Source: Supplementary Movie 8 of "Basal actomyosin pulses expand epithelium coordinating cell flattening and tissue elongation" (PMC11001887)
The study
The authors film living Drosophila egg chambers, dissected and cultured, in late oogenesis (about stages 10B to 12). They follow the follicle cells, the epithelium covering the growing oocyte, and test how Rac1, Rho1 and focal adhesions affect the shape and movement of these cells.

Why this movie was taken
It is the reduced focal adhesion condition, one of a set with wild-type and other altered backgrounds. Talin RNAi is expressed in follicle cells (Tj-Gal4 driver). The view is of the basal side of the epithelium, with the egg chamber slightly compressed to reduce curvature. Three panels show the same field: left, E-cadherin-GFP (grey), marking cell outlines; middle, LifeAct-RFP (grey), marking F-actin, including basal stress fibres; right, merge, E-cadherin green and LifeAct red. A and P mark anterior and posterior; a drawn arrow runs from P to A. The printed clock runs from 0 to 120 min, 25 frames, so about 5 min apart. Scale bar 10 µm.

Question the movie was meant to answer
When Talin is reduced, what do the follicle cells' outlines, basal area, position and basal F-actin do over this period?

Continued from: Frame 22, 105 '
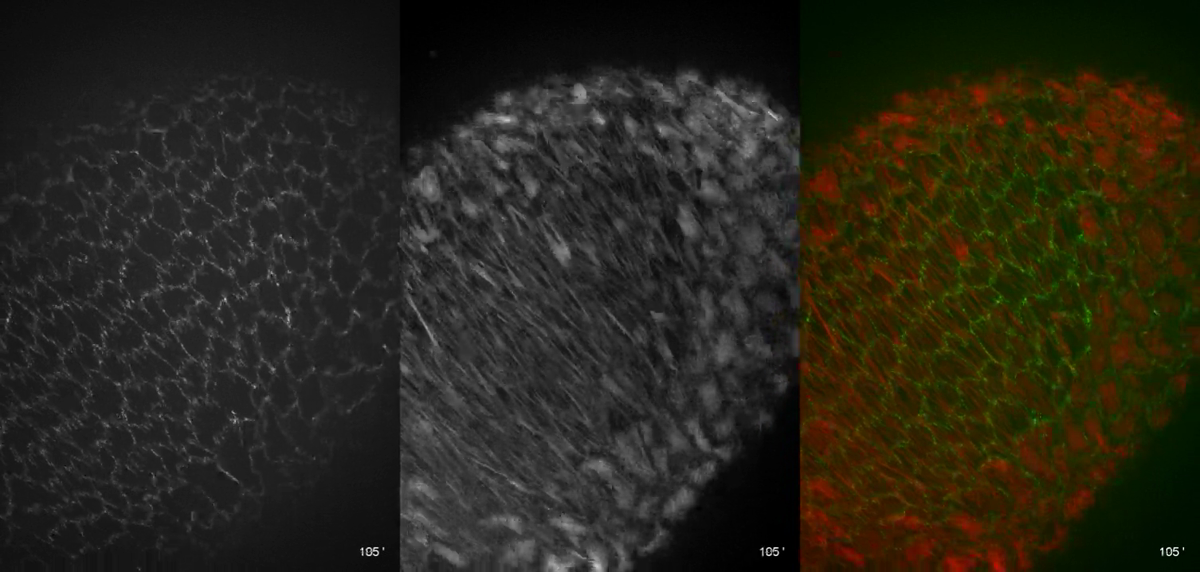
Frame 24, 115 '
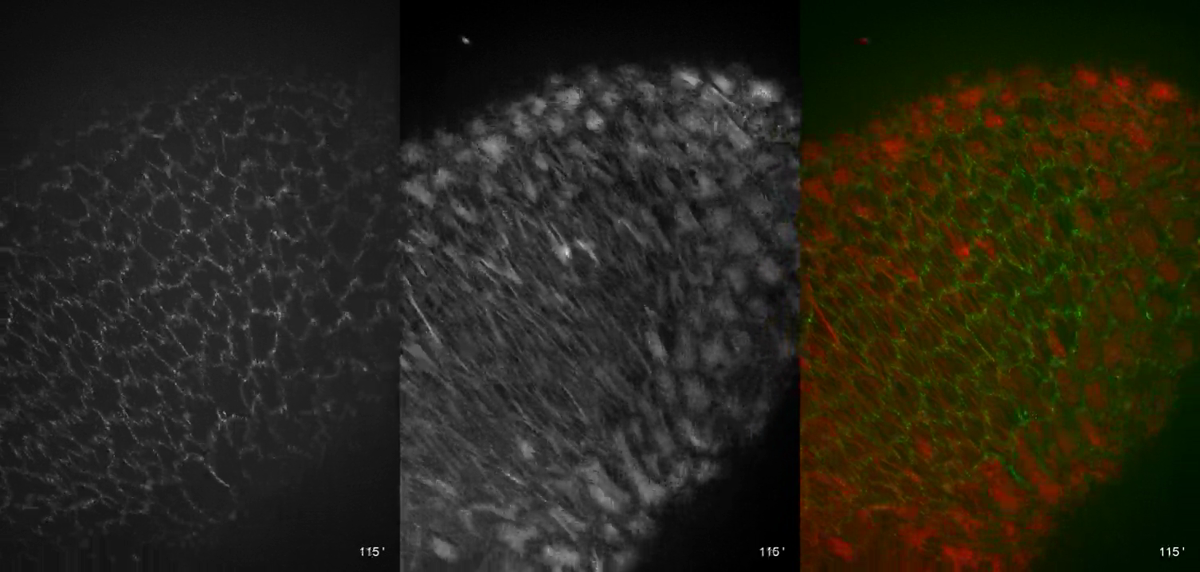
Two neighbouring Talin-depleted cells inside the array now concentrate their basal actin at the same time. The bundle that was dense and blunt at 105 min stays in place and brightens at one end into a compact spot, while a thin streak in the next cell sharpens by 110 min and is short and bright by 115 min, with E-cadherin between them. Surrounding fibres barely change, so myosin is probably drawing actin toward one end of each bundle, although myosin and adhesions are not visible. Nearby cells do otherwise: a block closer to the posterior rim dims and thins by 115 min, and a bundle nearer the flank becomes broader and brighter.

Cells on the opposite flank now show rounded blocks, roughly one per cell in a band about two cells deep, mostly appearing after 110 min, so this side comes to resemble the posterior-lateral rim. Tilt may still contribute, and soft block edges reflect lost image detail.

Central fibres remain aligned, and E-cadherin outlines stay continuous. Interior cells lose a further 3–5% of their basal area over these 10 minutes as both flanks close in by about 1 µm and the posterior-lateral cells move 1–2 µm toward the anterior.

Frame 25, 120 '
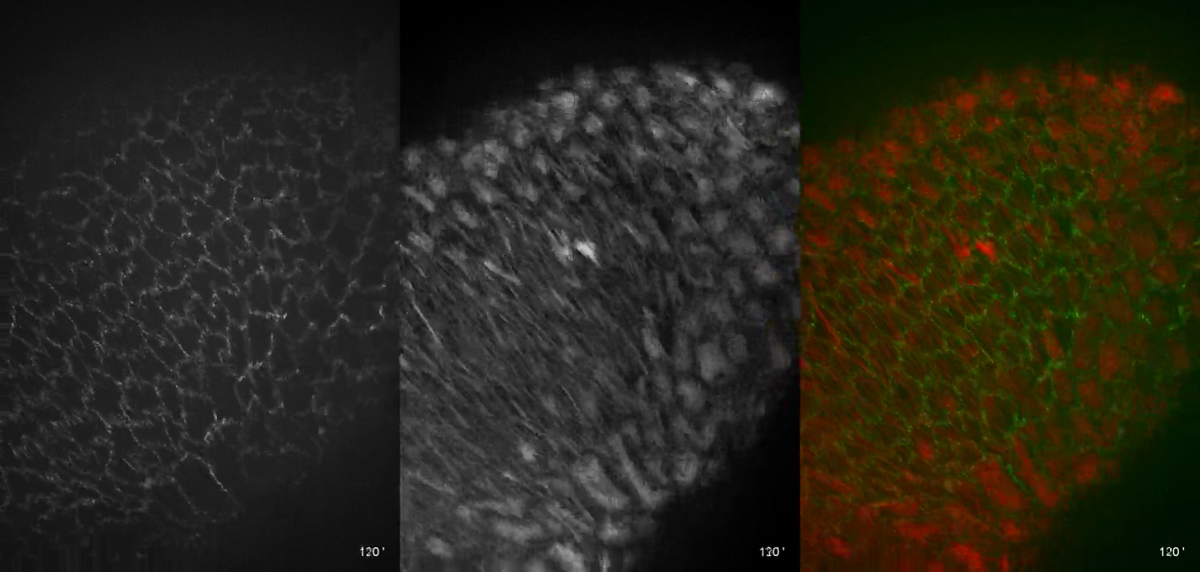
The two Talin-depleted cells inside the array now fall out of step. The bundle with the compact bright end dims and frays into a broader patch, while the short streak in the next cell thickens into the brightest, bluntest actin mass in the array. They stay a few microns apart in the same plane, so focus cannot easily explain opposite changes. Probably one contraction is relaxing as its neighbour's peaks.

Rim cells keep roughly one soft block each, and two elongated blocks at the anterior end of the posterior-lateral rim become better defined; tilt may still contribute there.

Central stress fibres remain aligned, and E-cadherin stays continuous around the bright pair, while the interior tightens by another 3%. Over two hours the sheet has therefore contracted steadily: interior basal area is down by more than a quarter, mostly through shortening along the stress fibres, and cells from both flanks have been drawn 11–14 µm toward each other's side, with the posterior-lateral cells also 7–10 µm further anterior. Rim cells, which contracted first, remain near 100 µm² with no clear re-spreading. Residual adhesion or junctions probably keep the sheet whole.

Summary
Basal stress fibres run across the egg chamber's long axis and, from other work, pull on the matrix through integrin and Talin. At 0 min the Talin-depleted cells still have a long, aligned array, and for about 25 min outlines, area and position hold while single edge cells gather and release actin. Then the sheet contracts. Rim cells that can be followed shrink first, from about 165 µm² at 15 min to 100 µm² by 70 min, as their actin becomes one compact, striated block per cell. Interior cells follow, from about 138 µm² at 30 min to 104 µm² at 100 min, and go on shrinking to 120 min. The interior shortens by about 23% along the fibres but 6% along the P–A axis, and cells from both flanks are drawn inward. By 120 min blocks form a band along the posterior-lateral rim and the opposite flank, and two cells inside the array gather actin out of step. The loss of fine detail from 90 min belongs to the recording and also affects the control movies.

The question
Outlines: E-cadherin stays a connected sheet, and contracted rim cells lose their toothed borders from about 65–85 min. Basal area falls by more than a quarter in the interior and by about 40% at the rim. Position: flanks converge by 11–14 µm relative to the centre, and posterior-lateral cells also shift 7–10 µm toward the anterior, mostly after 60 min. Chamber rolling would not move the two flanks in opposite directions. Basal F-actin goes from long aligned fibres to compact blocks, from the rim inward, while the centre stays aligned.

The wild-type movie gives the contrast. Its central cells also shrink, from a median near 100 to about 70 µm² by 75–85 min, and also form actin blocks; but its posterior cells then lose stress fibres and spread to about 170 µm² by 105 min. The Talin-depleted cells contract and show no clear spreading or broad stress-fibre loss within two hours. Reduced Talin therefore probably delays or blocks the spreading step. This is one movie per condition, and starting stage or compression may differ: the Talin-depleted cells start larger.

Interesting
First, contraction starts at the rim and moves inward, and rim cells hold near 100 µm² from 70 to 120 min. Cells turning to face us should look larger, so their shrinking is probably real. They may be waiting for a step that Talin supports, or simply be late. Confidence is moderate. Test by filming longer, with z-stacks projected along the surface.

Second, neighbouring cells inside the array gather actin out of step (105–120 min), in nearly the same place each time, on top of the slow contraction. This suggests cell-autonomous contractile bouts. Talin RNAi is known to lower basal myosin and the amplitude of actin oscillation at earlier stages (PMC5399299), so such bouts surviving here is notable. I am fairly confident of the asynchrony, less of the mechanism. Test with labelled myosin light chain and paxillin, and with a ROCK inhibitor.

Third, rim borders lose their teeth as their cells contract. Teeth probably mark protrusions from stress-fibre ends that penetrate neighbours and carry E-cadherin (PMC7174421), so the sheet may uncouple cell by cell before spreading; wild-type cells also lose theirs. Confidence is low to moderate. Test by mosaic labelling of membranes, or by cutting single fibres with a laser.

